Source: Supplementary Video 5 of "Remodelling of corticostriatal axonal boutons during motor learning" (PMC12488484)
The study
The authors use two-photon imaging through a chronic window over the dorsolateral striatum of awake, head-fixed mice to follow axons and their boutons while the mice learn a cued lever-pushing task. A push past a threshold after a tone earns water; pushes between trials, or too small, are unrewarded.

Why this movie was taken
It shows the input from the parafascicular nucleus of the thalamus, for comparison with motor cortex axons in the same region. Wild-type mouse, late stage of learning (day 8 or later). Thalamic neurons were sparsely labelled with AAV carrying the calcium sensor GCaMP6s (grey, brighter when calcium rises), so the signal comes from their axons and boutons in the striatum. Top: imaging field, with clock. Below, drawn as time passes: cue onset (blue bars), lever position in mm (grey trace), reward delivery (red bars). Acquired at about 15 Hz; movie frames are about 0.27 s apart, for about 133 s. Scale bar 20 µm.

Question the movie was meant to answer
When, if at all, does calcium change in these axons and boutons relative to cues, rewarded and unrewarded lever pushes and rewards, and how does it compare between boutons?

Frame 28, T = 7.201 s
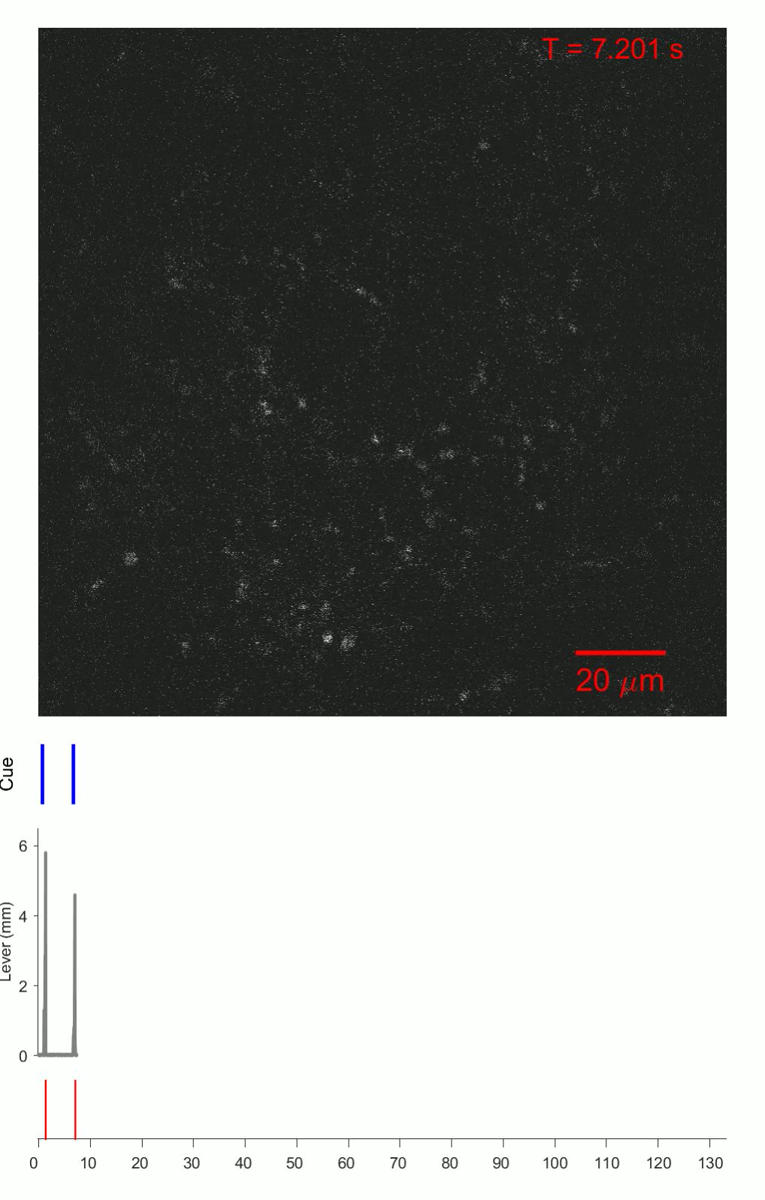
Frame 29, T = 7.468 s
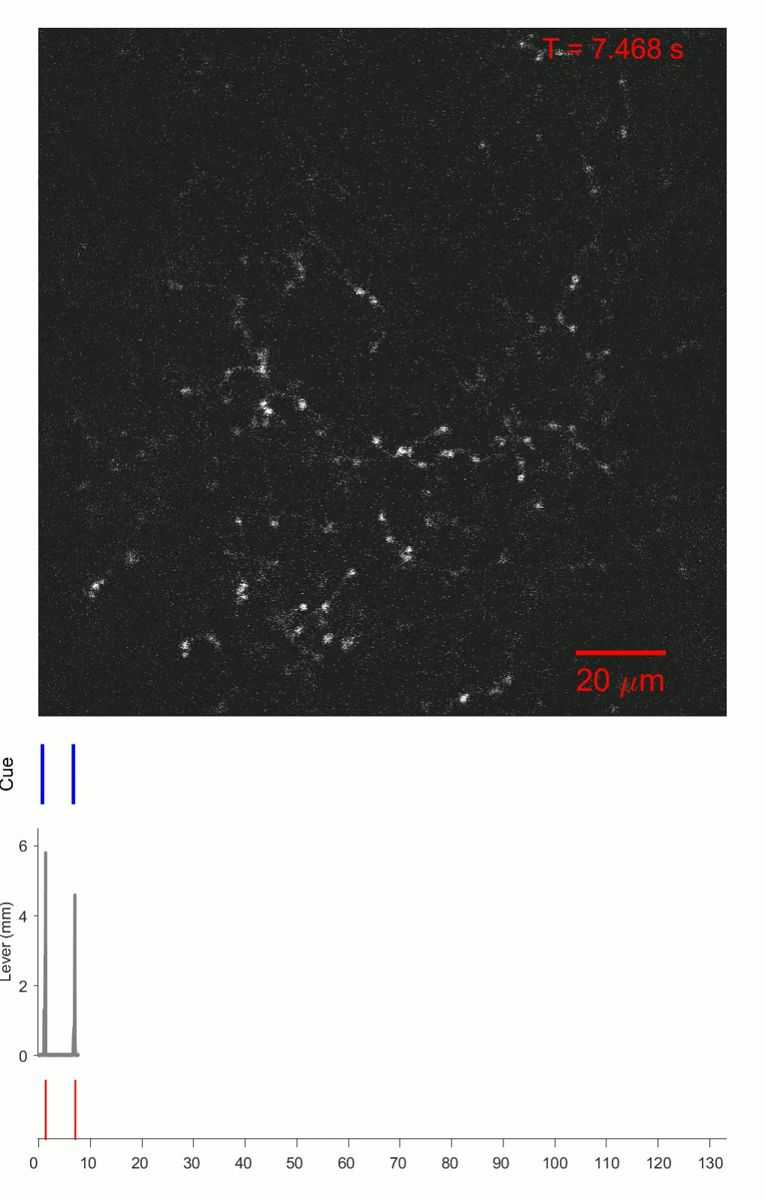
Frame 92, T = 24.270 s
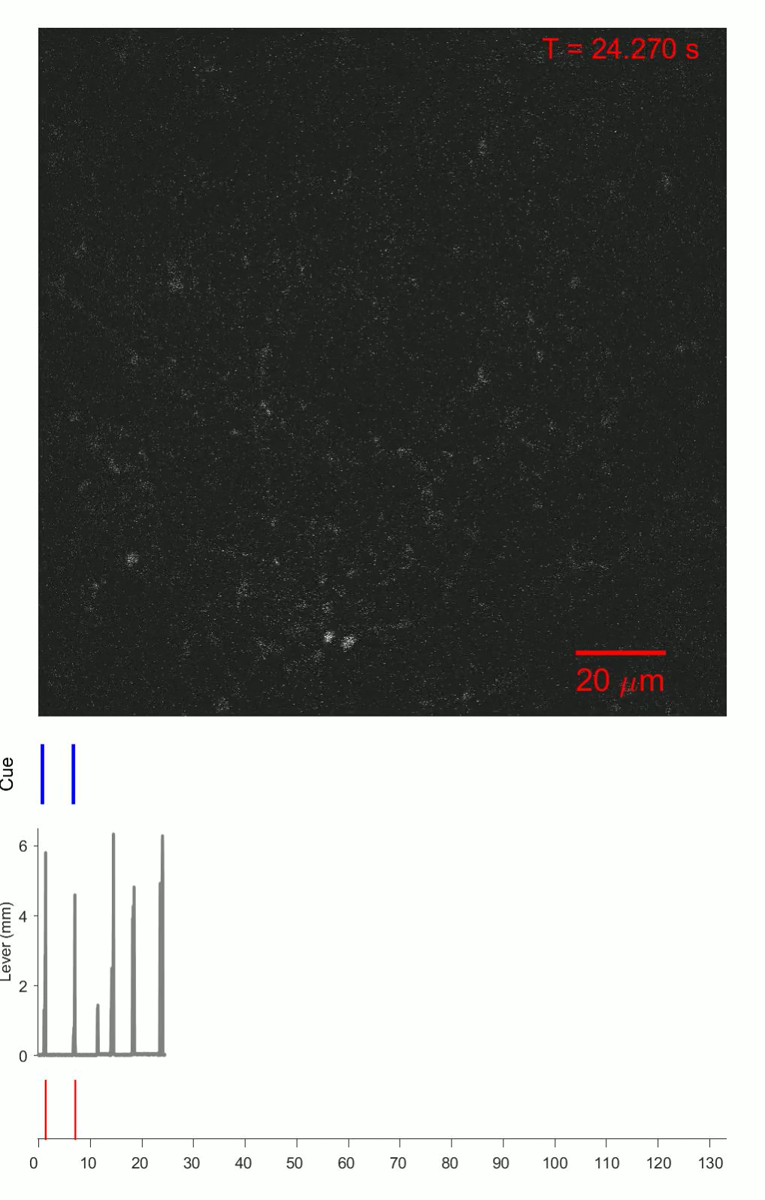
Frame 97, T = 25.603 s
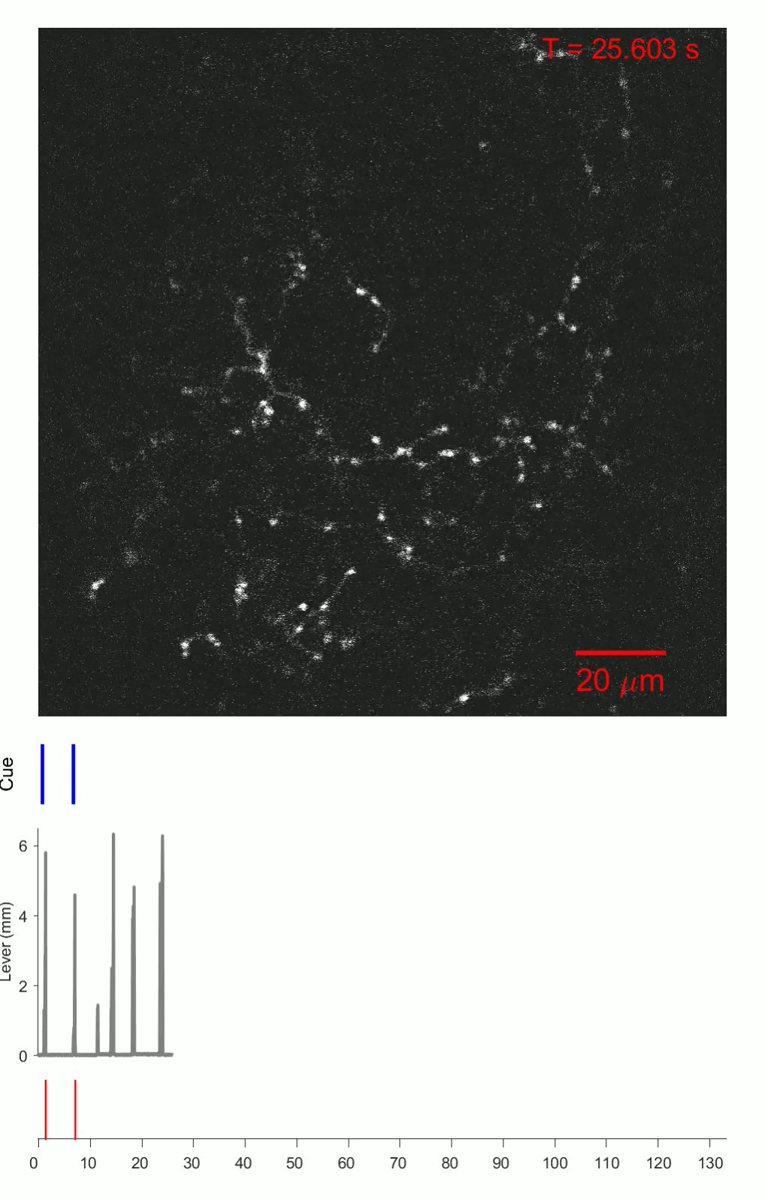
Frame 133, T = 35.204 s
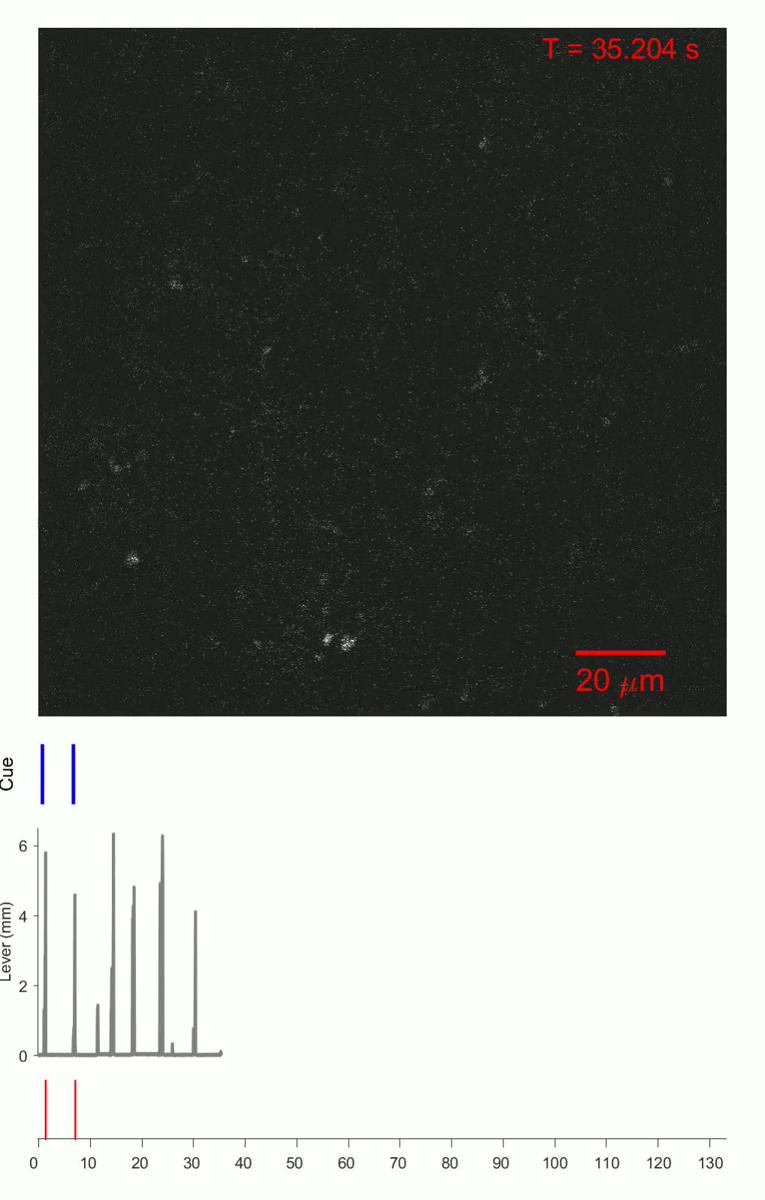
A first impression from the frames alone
Parafascicular boutons report the rewarded outcome, or something bound to it, rather than push size. Seen: all nine rewarded pushes, from about 2.6 to 6.2 mm, are followed by strong arbor-wide calcium rises. Most uncued pushes, including several near 6.3 mm, give nothing detectable or at most about a fifth of a rewarded response. The smallest rewarded push (near 95 s) gives a full response, while the 6.3 mm pushes near 36, 113 and 117 s give almost none. Boutons are still low after the cue and early movement at 88.5 s and raised by 89.1 s. Inference: the drive is probably water, licking or reward-related arousal, possibly gated by cue context. The movement command or its feedback is a poor fit, which is notable for an input often discussed in terms of action control and salience.

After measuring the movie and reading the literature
Thalamic axons light up after rewarded pushes
In this one mouse, the bright thalamic axons in the striatum fired after all 9 rewarded lever pushes and after few of 19 unrewarded ones, as the paper reports, but once they fired fully without reward, and dimmer axons in the same field followed most pushes whether rewarded or not.

The cause of this signal cannot be tested here: no licking trace, omitted reward, free water or unrewarded cue is in the movie, and cue, task period and reward coincide in all nine rewarded trials. What follows is one field, one mouse, one session.

Seen: the bright thalamic arbor rises after 9 of 9 rewarded pushes (mean +21.7 grey levels, minimum +8.4), against a median of +1.25 for 19 uncued pushes. Full-travel uncued pushes at 35, 113 and 116 s give +0.8 to +1.5. Onset varies least relative to reward, although in 1 of 9 the first step precedes it. Duplicate frames, saturation and in-plane motion do not explain this.

Against the reader's summary: 1 of 19 uncued pushes, at 23-24 s, is followed by a full-size event peaking at 25.6 s, with the same site pattern as a rewarded event (r=0.94, ratio 0.93). Another large one peaks at 78.9 s, and two smaller ones also exceed a fifth of a rewarded response. The 'full response' to the smallest rewarded push is a second transient, 2 s after reward; its first peak was +8.4. Such late transients, without lever events, are common. Licking or spout checking would fit them all, but this is inference.

The generalisation to parafascicular boutons fails in this field. Dim, axon-shaped structures also brighten with pushes. With masks drawn from half of the uncued pushes and tested on the other half, 16 of 19 uncued and 7 of 9 rewarded pushes exceed the quiet-time threshold. The three uncued misses are small pushes; the two rewarded misses are not. The surrounding ring is flat (+0.05 and +0.04 against +2.22 inside), against focus or neuropil light. In all 8 pushes with the arbor silent the dim axons still rose. They reach half-rise 0.3 s after push start, the arbor 1.05 s. They also rise again late after rewards, so they are not purely push-locked; single components are weak. Their nucleus of origin is untested.

The main finding is already in the source paper: thalamostriatal axons 'active almost exclusively during RM trials', Fig. 3j, citing this movie, and a similar conclusion about salience rather than movement. Fig. 4 adds only structure for thalamic axons, and omission was tested only in cortical axons. Functional diversity within the rat parafascicular nucleus is known, as are action and reward signals in neighbouring intralaminar neurons. What remains is the single-trial exceptions and the dim push-following axons, not mentioned in the passages I read; a thin active band in the unrewarded panel of Fig. 3j may be related. Late motor-cortex axons show no comparable field-wide reward response.

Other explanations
1. Reward or outcome signal independent of licking (about 0.2). For: 9/9. Against: full unrewarded event, multi-peaked responses. Not excludable.
2. Cue-gated movement signal (about 0.15). For: all 9 rewarded pushes were cued. Against: the main rise waits until after reward at 88.6 and 95.1 s; full uncued event.
3. Push size or movement command in the bright arbor (<0.05). Against: full-travel pushes near zero.
4. State or engagement alone (<0.1). For: after 97 s no rewards and almost no arbor activity. Against: silent and responsive pushes interleave earlier (17.9, 23.1, 35.2, 46.6 s).
5. Motion, saturation or display (<0.03). Against: checks above. For, weakly: one static patch dims after rewards.
For the dim axons: focus shift or neuropil light is the main rival. Against: a ring 5-10 binned px around them gives +0.05/+0.04 against +2.22 inside; one static blob and the earlier two-blob patch do not rise on uncued pushes. Limit: only one further static blob was available. Labelling outside the parafascicular nucleus is untested.

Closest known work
Nearest: PMC12488484 (source, opened): same selectivity from the same kind of data, including this movie, as an average. Left as new: single-trial exceptions and dim push-following axons.
PMC10079292 (opened in passages): mouse rostral intralaminar neurons to dorsal striatum, photometry, signals at action initiation and reward acquisition. Similar two time points; other nuclei, no axon resolution.
PMC11097993 (opened in passages): rat parafascicular units respond to stimulus, lever press and reward collection, with different units different. So functional diversity within the nucleus is known; not shown for axons in dorsolateral striatum.
PMC13308099 (preprint, opened in passages): rat PF photometry, cue/orienting signals and, at consumption, a peak then a dip; partly opposite to the sustained activity here.
PMC11195117 (source preprint v2, searched): my words matched only the reference list.
PMC8029974: listing only, not opened.

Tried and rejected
Wrong time axis in a check, replaced in a check. A loose ROI set gave AUC<0.5 for a quarter of ROIs; following it up found the push-following axons, so they were found post hoc. Per component, 3 of 13 met a strict >=8 of 9 held-out criterion, all 13 met 7 of 9: single components are weak and the claim rests on the pooled trace. Max-minus-baseline amplitudes are biased upward (random null 0.85); by that measure the dim axons responded slightly more to unrewarded than to rewarded pushes (p=0.027). The dim-axon trace also shows second rises after rewards without pushes, so it is not purely push-locked, and component correlation with the arbor reaches 0.5. PF-M1 pairwise correlation comparison failed (memory error); none is claimed.

